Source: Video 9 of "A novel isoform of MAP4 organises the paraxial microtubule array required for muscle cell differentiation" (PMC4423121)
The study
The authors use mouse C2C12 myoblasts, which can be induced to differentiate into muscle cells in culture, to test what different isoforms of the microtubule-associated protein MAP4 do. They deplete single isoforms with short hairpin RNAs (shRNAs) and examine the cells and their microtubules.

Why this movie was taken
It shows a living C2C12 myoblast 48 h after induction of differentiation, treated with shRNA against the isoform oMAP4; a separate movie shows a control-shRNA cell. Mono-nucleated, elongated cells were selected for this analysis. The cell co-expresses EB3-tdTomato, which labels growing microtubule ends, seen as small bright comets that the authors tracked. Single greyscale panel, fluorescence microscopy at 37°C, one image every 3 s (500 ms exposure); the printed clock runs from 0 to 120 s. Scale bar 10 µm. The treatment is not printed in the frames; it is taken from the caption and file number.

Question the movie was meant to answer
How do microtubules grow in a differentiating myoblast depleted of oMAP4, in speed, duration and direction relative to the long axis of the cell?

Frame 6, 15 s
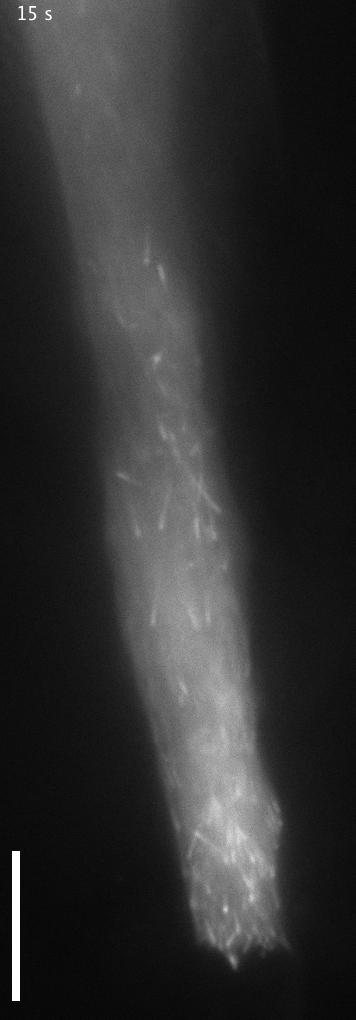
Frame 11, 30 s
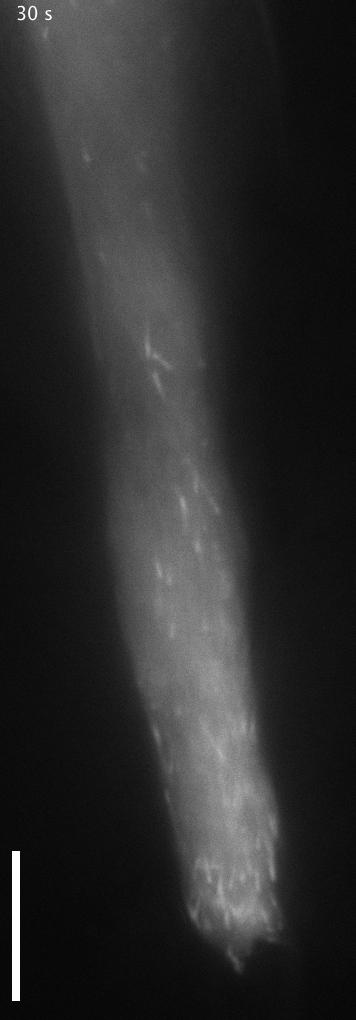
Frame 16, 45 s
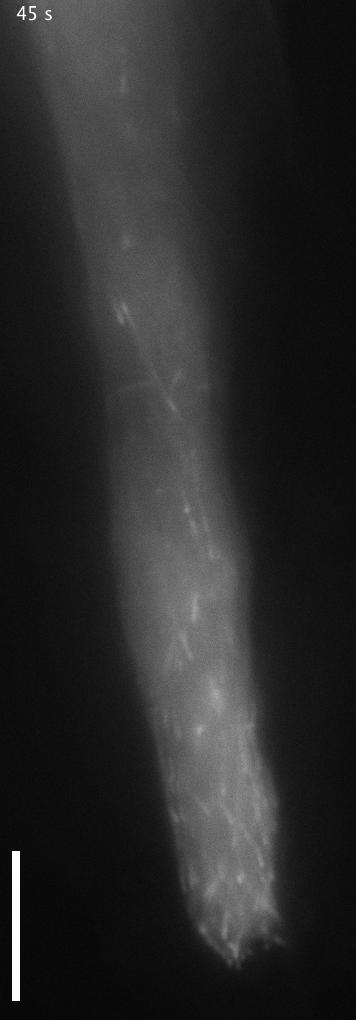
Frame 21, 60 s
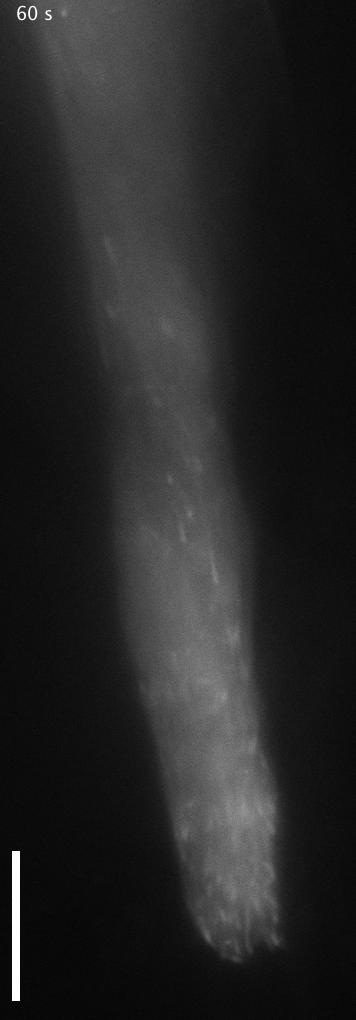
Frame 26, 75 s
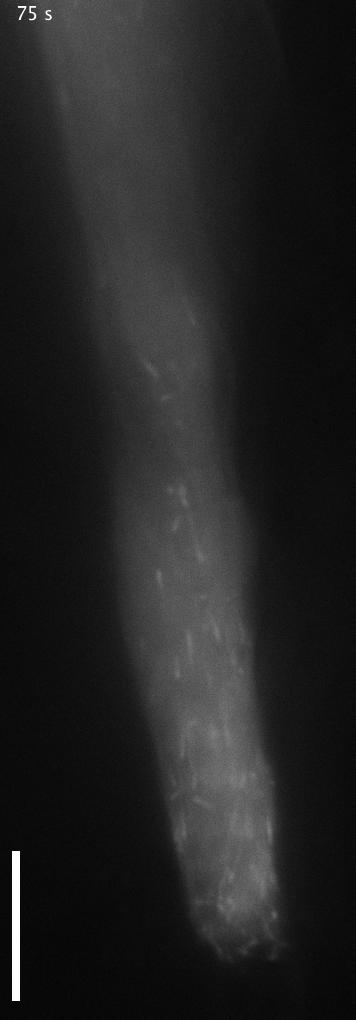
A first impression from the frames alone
A straight track with EB3 ends growing apart from a shared region. Seen: V-shaped and three-armed EB3 figures form within a few micrometres at 33-42 s. A faint straight line then joins an end growing toward the cell body to one growing tipward (about 42-48 s). The backward end continues to about 60 s and is somewhat slower (about 0.3 against 0.4 µm/s). Established: EB3 marks growing plus ends, and EB proteins can also mark growing minus ends, which are normally slower. Inference: either two antiparallel microtubules were nucleated along a common guide, or a free microtubule grew at both ends. Antiparallel growth is likelier because the backward speed is high for a minus end, but the movie does not exclude the alternative. Each predicts a different defect: poor polarity sorting, or poor minus-end capping.

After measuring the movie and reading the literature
Two growing microtubule ends pass head-on
In this one event, what looks like a single line growing outward at both ends is most likely two separate microtubules that were still about 5 µm apart at 27 s, grew towards each other, met at about 33 s and carried on past each other.

Two limits come first. This is one event in one cell, and the tipward end's identity is not settled through a one- or two-frame overlap. Whether the two ends share a depth or a bundle, and whether both are plus ends, cannot be tested in this movie.

At the waist of a myoblast depleted of oMAP4, a faint straight line joins two EB3-marked ends moving apart. The first reader asked whether two microtubules had started there or one was growing at both ends. The picture is real, but the frames before it show the ends approaching. A kymograph along the line is an X. The tipward comet is already travelling at frame 4 and is found in all 8 frames before the meeting; none of 596 displaced paths does as well. The bodyward comet is secure from frame 10; 1.3% of displaced paths match its two frames. The gap closes from 4.75 to 2.51 µm and then the two merge at frame 12. An independent linker carries the bodyward comet through. In none of six synthetic pairs born at the meeting are the earlier frames filled. Two ends of one microtubule cannot first approach each other, so two-ended growth would need a swap of identity in the overlap.

Several measurements do not fit a perfectly clean pass. The tipward end stalls for one frame, and its earlier and later lines miss by about 1 µm. The bodyward end slows later, so a fit to its late frames does not predict its start. Both are fast against the paper's plotted speeds. I also withdraw frame 9, where I had taken a different comet for the bodyward end.

The speed argument for a minus end fails: the bodyward end moves at 0.35-0.39 µm/s around the meeting and about 0.27 later. A left arm with no visible predecessor remains unexplained; it may be a turned end, a new end or one entering focus.

Automatic counts give 13 head-on passes here and 28 in one control cell, both within time-shifted nulls, and no excess of opposed births. They give no evidence for a shared guide and none about oMAP4.

The source paper's Figure 3I appears to draw this cell, with a bodyward track passing a tipward one at the waist. Opposed growth is also plotted in normal differentiating cells, and bidirectional EB3 growth along shared tracks is described in muscle fibres (PMC6759837). What stands is microtubules of opposite polarity along one projected path. A shared origin is very unlikely here, and nothing points to a minus-end capping defect.

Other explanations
(1) Tipward end ended or turned into the left arm at frame 13 and another comet continued tipward: about 10%. For: stall, offset, left arm at the same place. Against: a near right-angle turn, while an end carries on along the same line. This still leaves the bodyward end older than the meeting. (2) Two antiparallel microtubules nucleated together at the site: about 3%. Against: both comets precede the meeting; no excess of opposed births. For: the overlap at frames 12-13 could hide two replacements at once. (3) One free microtubule growing at both ends: about 2%. Against: the ends approach before they separate; the bodyward end is not a slower class. (4) Sliding of a short microtubule, or other: about 2%; the comets have trailing tails and steady long paths.

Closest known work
Nearest: PMC6759837 (opened at passages), live muscle fibres: EB3 plus ends grow bidirectionally along shared tracks, change speed abruptly, and velocity is independent of direction. Same: opposed EB3 growth with changing speed in muscle. Differs: adult fibres, growth from Golgi elements, and no head-on meeting in the passages read. Source PMC4423121 (opened at passages and figures): opposed growth plotted, antiparallel encounters in vitro. PMC8606533 (opened at passages): EB3-marked growth is a constant rate with large fluctuations. PMC4947180 (opened at passages): more somaward EB3 comets in axons after augmin loss. PMC1971230 (opened, one passage): EB3 in myoblasts, no opposed encounter there. Left as new: nothing beyond one more example.

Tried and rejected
Common origin: rejected by kymograph, follower against displaced paths, and synthetic pairs. The first synthetic test used one lane and a different search window from the real comets; replaced by a check. Frame 9 as the bodyward start: withdrawn. Two speed classes: rejected; the difference depends on the frames fitted. Back-projection at one late speed: failed. Excess of head-on passes or opposed births: none. Spliced or repeated frames: none. Search for head-on EB3 encounters in cells: no closer paper by title.

